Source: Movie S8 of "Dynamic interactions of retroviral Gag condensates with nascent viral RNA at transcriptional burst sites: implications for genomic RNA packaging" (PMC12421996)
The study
The authors use live-cell confocal imaging of quail fibroblasts (QT6 line) carrying a doxycycline-inducible, modified RSV provirus to study how the viral structural protein Gag behaves relative to sites where viral RNA is being made.

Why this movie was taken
Gag is normally scarce in the nucleus, so cells also received NP214, a dominant-negative fragment (FG repeats) of nucleoporin Nup214, used to block nuclear export of Gag. Cells were induced for about 2 h. Red: Gag-SNAPTag with JF549 dye. Green: unspliced viral RNA, carrying MS2 stem-loops bound by a YFP-tagged coat protein; unbound coat protein also gives nuclear signal. The brightest green object in a nucleus is taken as the transcription site (burst). Blue: DRAQ5 nuclear stain. White: computed channel marking pixels with both red and green signal. Single panel, single confocal plane, about 1 frame per second for about 5 min (printed clock 0:00 to 5:00). Scale bar 1 µm.

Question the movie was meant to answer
When nuclear export is blocked, where are Gag foci relative to the viral RNA transcription site, and how do their positions and signals change over time?

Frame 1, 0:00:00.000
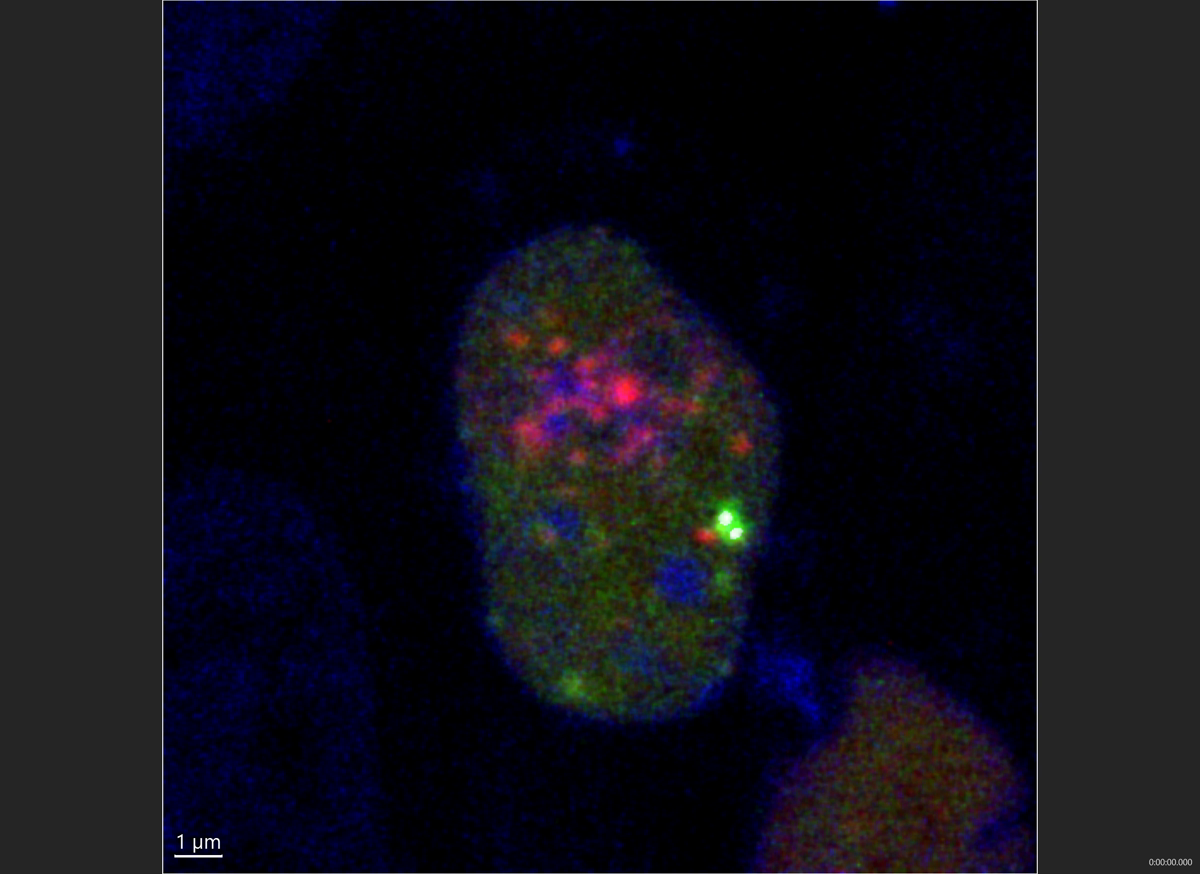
In this quail fibroblast nucleus, host RNA polymerase II transcribes an integrated RSV provirus, and unspliced viral RNA builds up at that locus because its MS2 loops gather YFP coat protein. Full-length unspliced RNA serves as both the Gag mRNA and the genome that Gag packages. From other work, Gag made in the cytoplasm enters the nucleus and is exported again through CRM1 (PMC7157774). NP214 should block that exit, so the movie can ask whether retained Gag meets viral RNA where it is made.

The provirus is already active. One intense burst lies a little under a micron inside the nuclear edge, resolved into two lobes about 0.4 µm apart, perhaps replicated sister copies or two RNA clusters. Both contain co-signal pixels, suggesting Gag is already at the burst, though overlap in one optical plane does not prove binding. A separate Gag focus abuts the burst on its inner side, the one to follow. A much fainter YFP patch sits about 1.3 µm from the burst, beside a dense DNA body, and could be a small satellite of viral RNA. Most Gag lies farther away, in foci and an irregular patch about 3 µm off, possibly nucleolus-associated, so nuclear retention does not send all Gag to the provirus. The dim nucleoplasmic YFP is probably largely unbound coat protein. A neighbouring nucleus holds both proteins diffusely, with no obvious burst in this plane.

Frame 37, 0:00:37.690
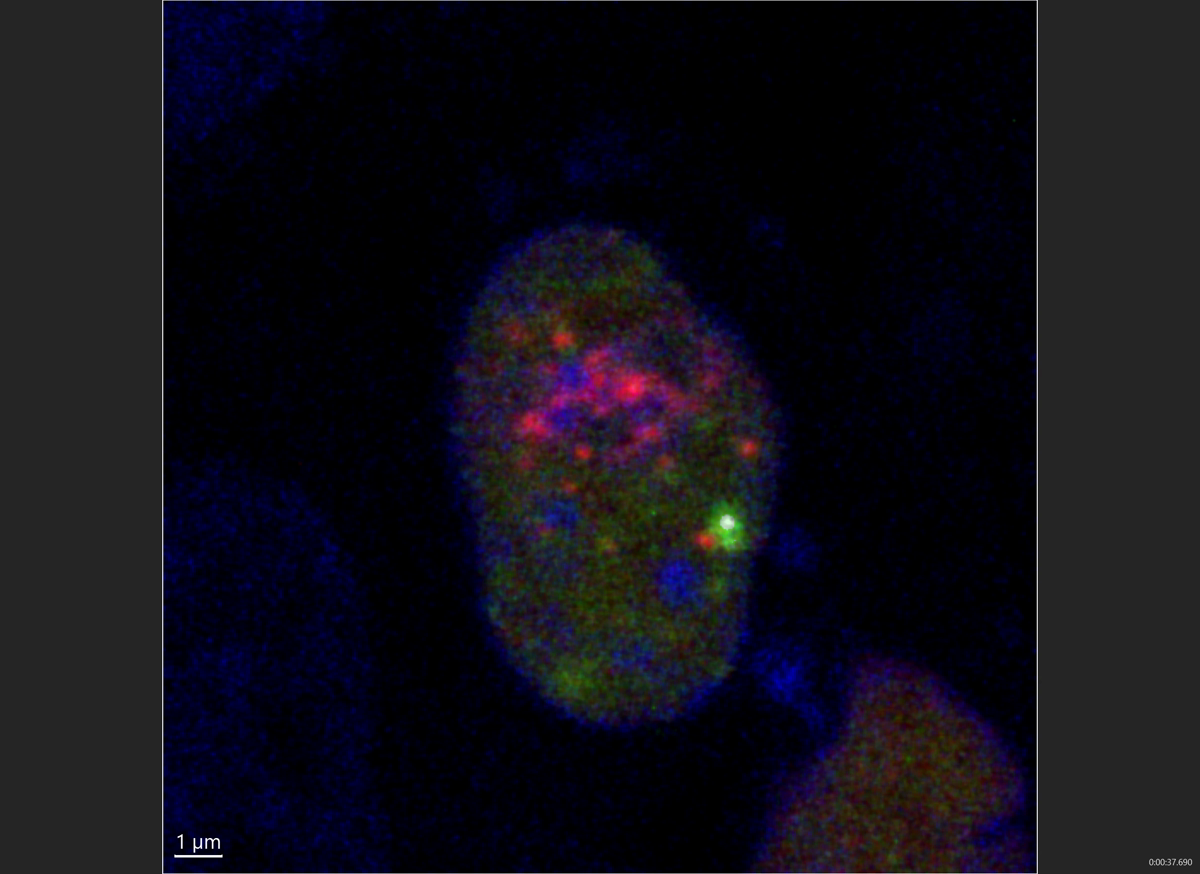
The viral RNA cluster dims modestly while the adjoining Gag focus stays beside it. The lobe nearer the nuclear edge has lost roughly a fifth to a third of its YFP, against about a tenth for the nucleoplasm and the neighbouring nucleus, so bleaching explains only part of its loss. The brighter lobe starts at the top of the display range, so its true loss is hidden and the two cannot be compared fairly. The lobes also trade brightness from second to second, and the outer lobe's co-signal shrinks to a trace at 0:38 but was present a second earlier. That flicker fits small RNA rearrangements or tilting through the plane better than lasting RNA release.

The Gag focus remains against the burst's inner side throughout, neither merging nor separating, with only slivers of edge co-signal near 0:31 and 0:37. A small, freely diffusing complex would cross this distance within about a second, so the focus is probably held by chromatin, RNA or its own bulk. In other work, export-defective RSV Gag foci also appeared tethered, partly at splicing speckles (PMC4562304). Most Gag foci far from this burst also barely move, so persistence alone cannot show tethering to viral RNA. The large Gag patch keeps its overall arrangement, with no visible recruitment to the provirus.

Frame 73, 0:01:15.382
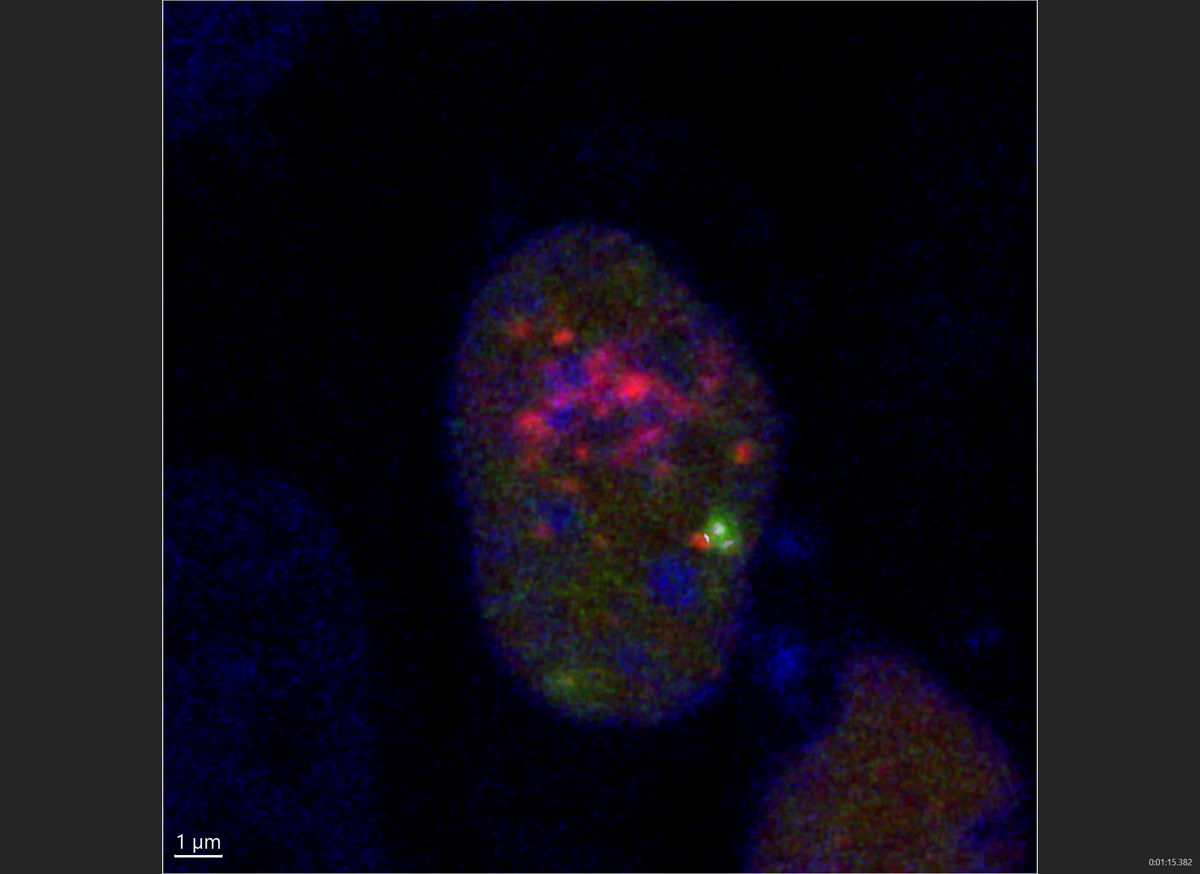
The Gag focus and the viral RNA burst remain neighbours, and their rims now overlap enough to give brief slivers of co-signal: near 0:54, at 1:04 to 1:06, at 1:11 and again as the interval ends. Their centres are still a little under half a micron apart, so this is contact or optical overlap at the rim, not fusion. Each sliver lasts only one to three seconds, and most of the interval has none, so repeated threshold crossing is enough to explain them and they cannot be called Gag loading onto RNA.

Both lobes keep co-signal in most frames, the outer one flickering and the inner core shrinking steadily. The shrinkage follows the fall in YFP, which is also dimming across the nucleoplasm and the neighbouring nucleus, so bleaching can account for much of it without RNA leaving the provirus.

Burst and Gag focus both shift about 0.1 µm inward, and the dense DNA body beside them moves about half as far in the same direction. Local chromatin or nuclear movement probably carries all three, so their shared motion does not prove that Gag is tethered to viral RNA.

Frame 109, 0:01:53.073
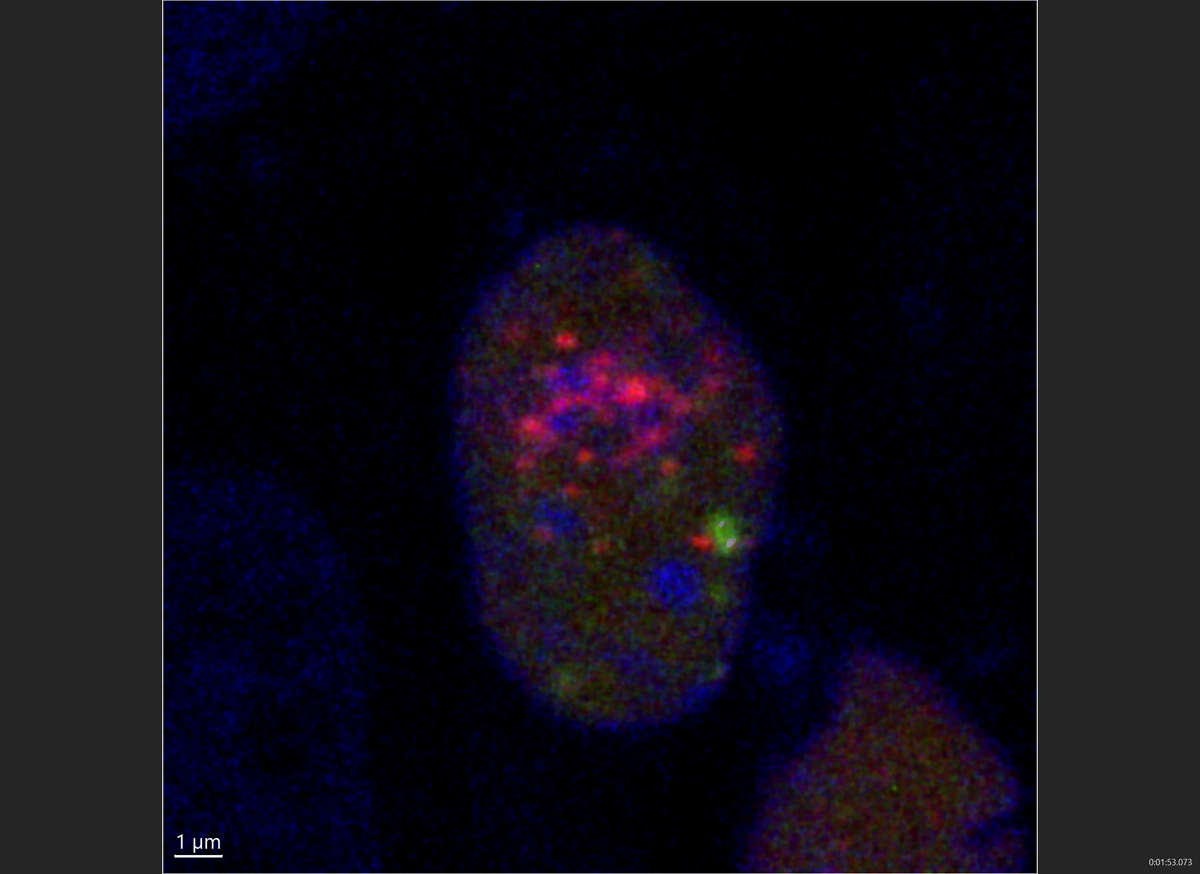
The Gag focus stays beside the viral RNA burst, and their edge contact strengthens for a while and then lapses. Edge co-signal is present in most frames up to about 1:31, largest near 1:27, drops out for three seconds, returns at 1:35 to 1:37, and afterwards appears only as isolated traces. The centres remain a little under half a micron apart, with no merger or visible transfer of Gag into the burst. Contact therefore lasted longer than the earlier slivers but stayed intermittent. A small relative shift of two separately held bodies would explain this, as would a brief, weak interaction. The Gag focus is also somewhat brighter than at the start, which alone would push more of its rim over the co-signal threshold.

The burst dims near 1:27, recovers both lobes and their co-signal cores by 1:34 to 1:40, then dims again. DNA-stained bodies outside the nucleus brighten with that recovery and fade afterwards, which points to the cell shifting through the optical plane rather than transcription switching. At 1:35 the edge strip and both cores are present together, so contact at the rim does not require the burst to fade.

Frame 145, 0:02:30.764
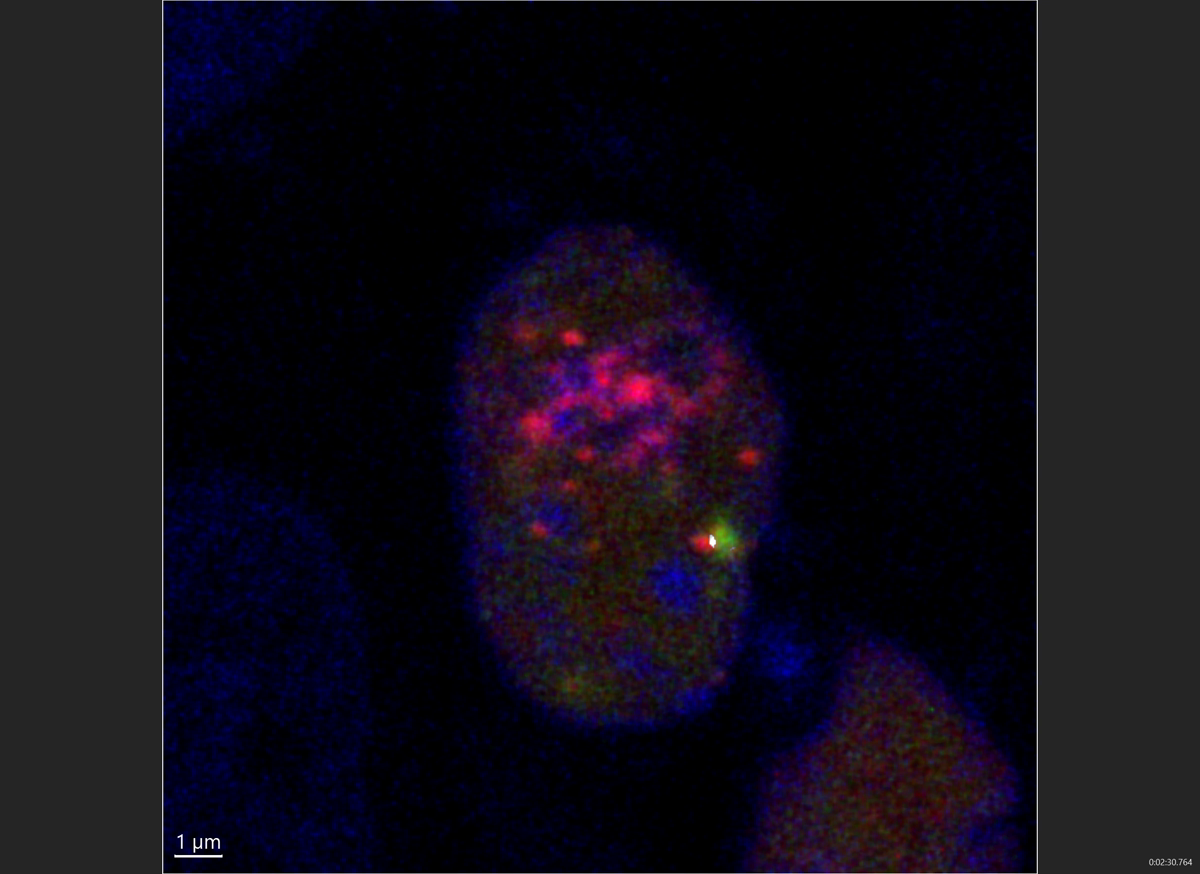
Gag and viral RNA overlap more often, and by the end more broadly. Slivers of edge co-signal reappear at 1:56 and from 2:00 to 2:07, lapse for about five seconds, return at 2:13 to 2:19, and run from 2:24 to 2:30, when a compact patch forms between the two bodies. Contact is thus recurrent, with most bouts lasting only a few seconds. The spacing of the bodies has not clearly changed and they remain distinguishable, so this is partial overlap rather than merger. Because the Gag focus is brighter than at the start, more overlap need not mean that RNA has moved toward it.

The burst brightens near 1:59 with both co-signal cores. By 2:30 it has dimmed and its cores are almost gone, but both were still present a second earlier, so this is a momentary loss. The DNA-stained body outside the nucleus is also dimmer from about 2:24 to 2:30 than in the seconds before, so a shift through the optical plane can explain the dimming and may blur the two rims into overlap. A nascent Gag–genome complex remains possible, but nothing here shows RNA passing to Gag. The distant Gag patch shows no comparable change.

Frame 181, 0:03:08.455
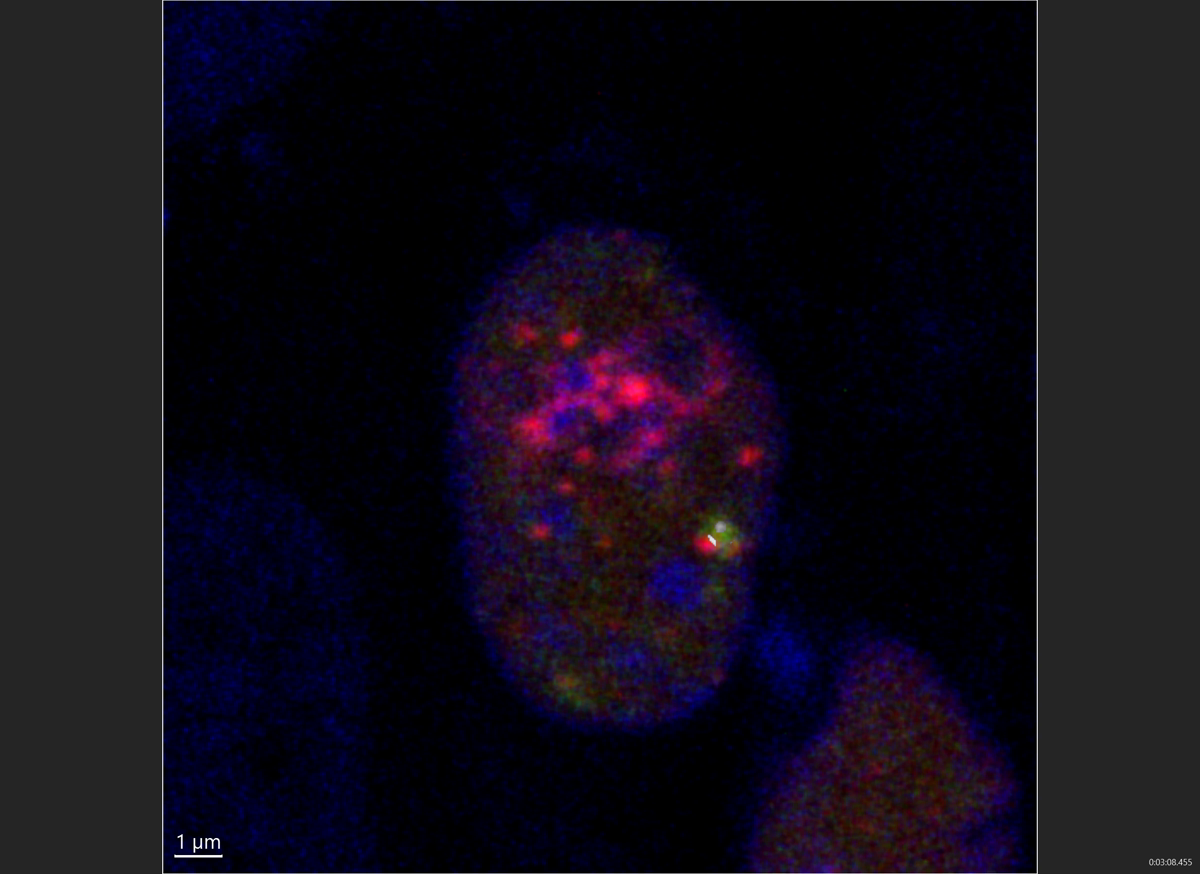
Viral RNA and the Gag focus now overlap almost continuously. Edge co-signal drops out only for a second or two, at 2:37, at 2:43 to 2:44 and at 2:49, and is present in every frame from 2:50 to 3:08, varying from thin strip to compact patch. The earlier occasional slivers have become lasting contact at the rim.

The burst's cores and the edge signal vary separately enough that RNA need not be passing from one to the other: at 2:50 the edge contact and both cores coexist, at 3:02 the cores vanish while contact remains, and one core is back by 3:08. The patch also changes size from one second to the next, much as a narrow overlap near a detection threshold would.

The adjoining Gag focus is brighter than at the start, by about a third, while the spacing of the bodies is little changed. Fuller contact could therefore reflect more Gag in the focus, or a better-centred focus, as well as weak Gag–RNA binding. A second, weaker Gag signal is now recognisable in the burst's outer lobe, about 0.6 µm from the main focus. It stands out as YFP fades, so it is not simply YFP leaking into the Gag channel. The bodies still have not merged, and the distant Gag foci stay in place.

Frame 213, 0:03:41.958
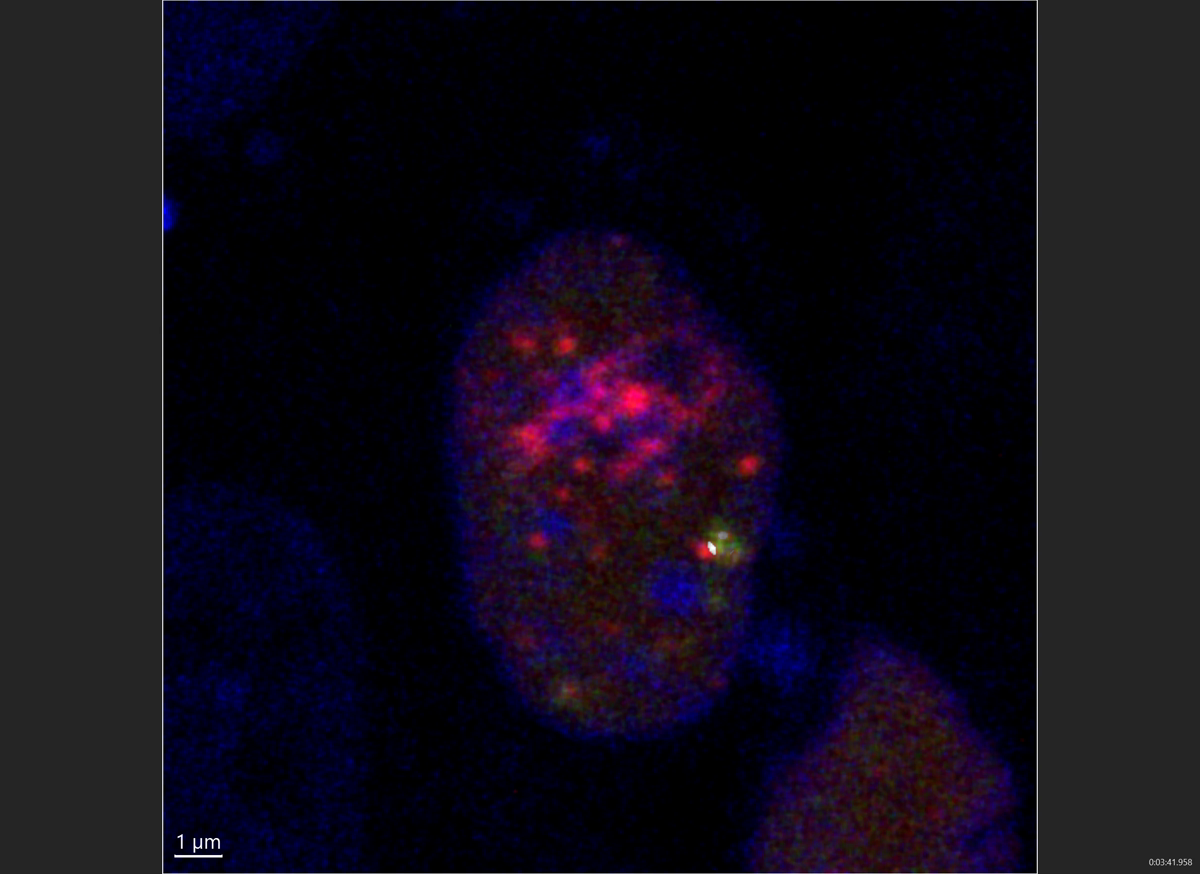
The Gag focus stays docked beside the viral RNA burst, and their overlap is nearly unbroken although its extent keeps changing. Edge co-signal is missing only for about two seconds near 3:17, is strong around 3:22 to 3:25, is only a sliver at 3:30 to 3:37, and forms a compact patch at 3:42. Its area is almost unrelated from one or two seconds to the next, so these swings are mostly flicker in a narrow rim rather than separate binding events. They fit two bodies held a few tenths of a micron apart, with small RNA rearrangements, tilts or noise altering their overlap. Brief Gag–RNA binding remains possible.

The burst's inner cores are clear near 3:16, when the edge signal is weak, and faint near 3:25, when it is strong, yet a small core coexists with the 3:42 patch, so RNA transfer to Gag still isn't shown.

Distant Gag foci and the dense DNA body drift about 0.15 µm together with the pair, so this is whole-nucleus or stage movement. Their preserved spacing does suggest that both neighbours are confined within the nuclear interior.

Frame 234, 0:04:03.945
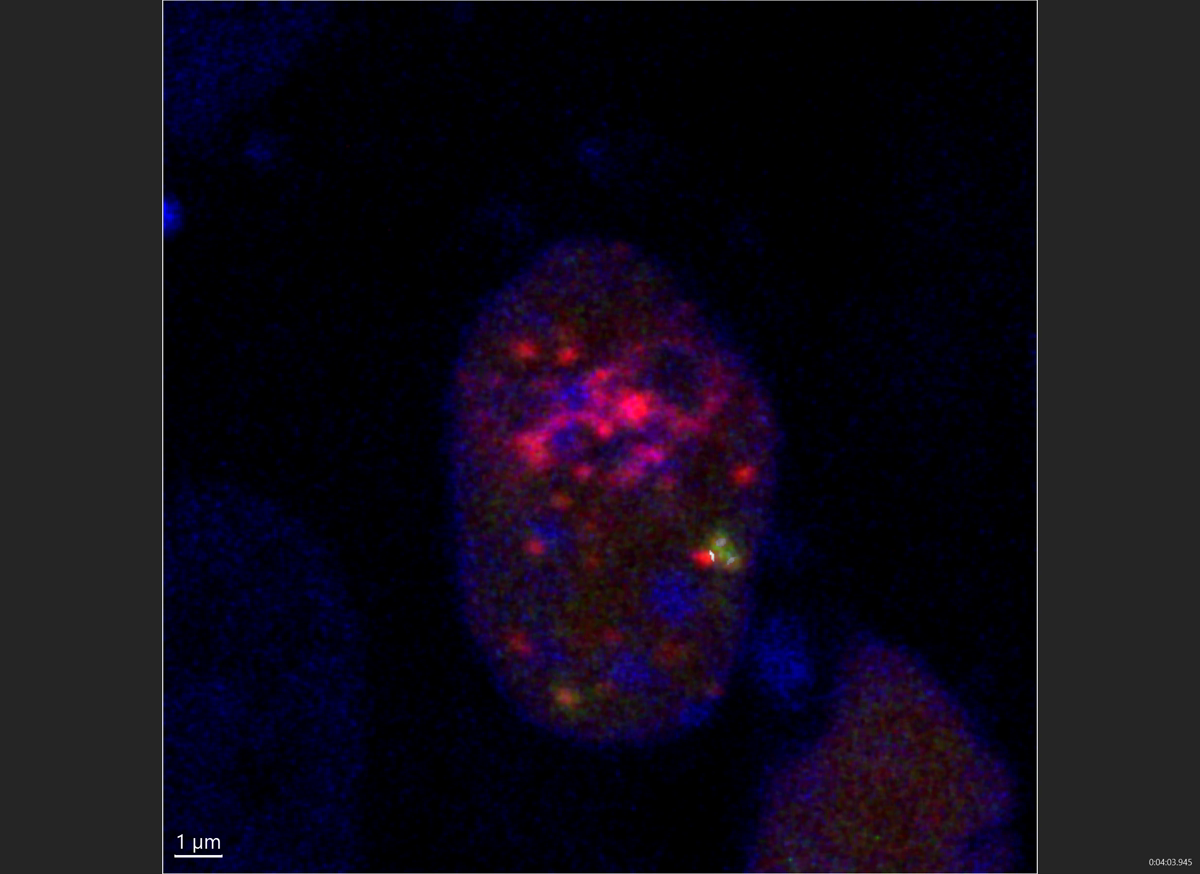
Gag and viral RNA remain paired at the provirus, touching in almost every frame without maturing into a merged body. Edge co-signal is absent only for single frames, such as 3:46, grows to a patch by 3:52 to 3:56, thins to a trace around 4:00 to 4:02, and is a strip again by 4:04. The centres stay roughly 0.4 µm apart.

The burst dims and its cores shrink near 3:52 to 3:53, as the DNA body outside the nucleus fades, and both are recovering by 3:54 to 3:56 while the edge patch is still present. Tilting or movement through the optical plane therefore probably contributes to these changes, and RNA passing to Gag is not needed to explain them. Second-by-second co-signal flicker is a poor measure of binding and unbinding; the lasting proximity is firmer evidence.

A fainter spot near the nucleus's far pole also holds Gag and YFP throughout without crossing the co-signal threshold. It could be an RNA–Gag complex away from the burst, but unbound coat protein or chance overlap remains possible. Its Gag part is now well above its starting level, and other Gag foci have brightened too.

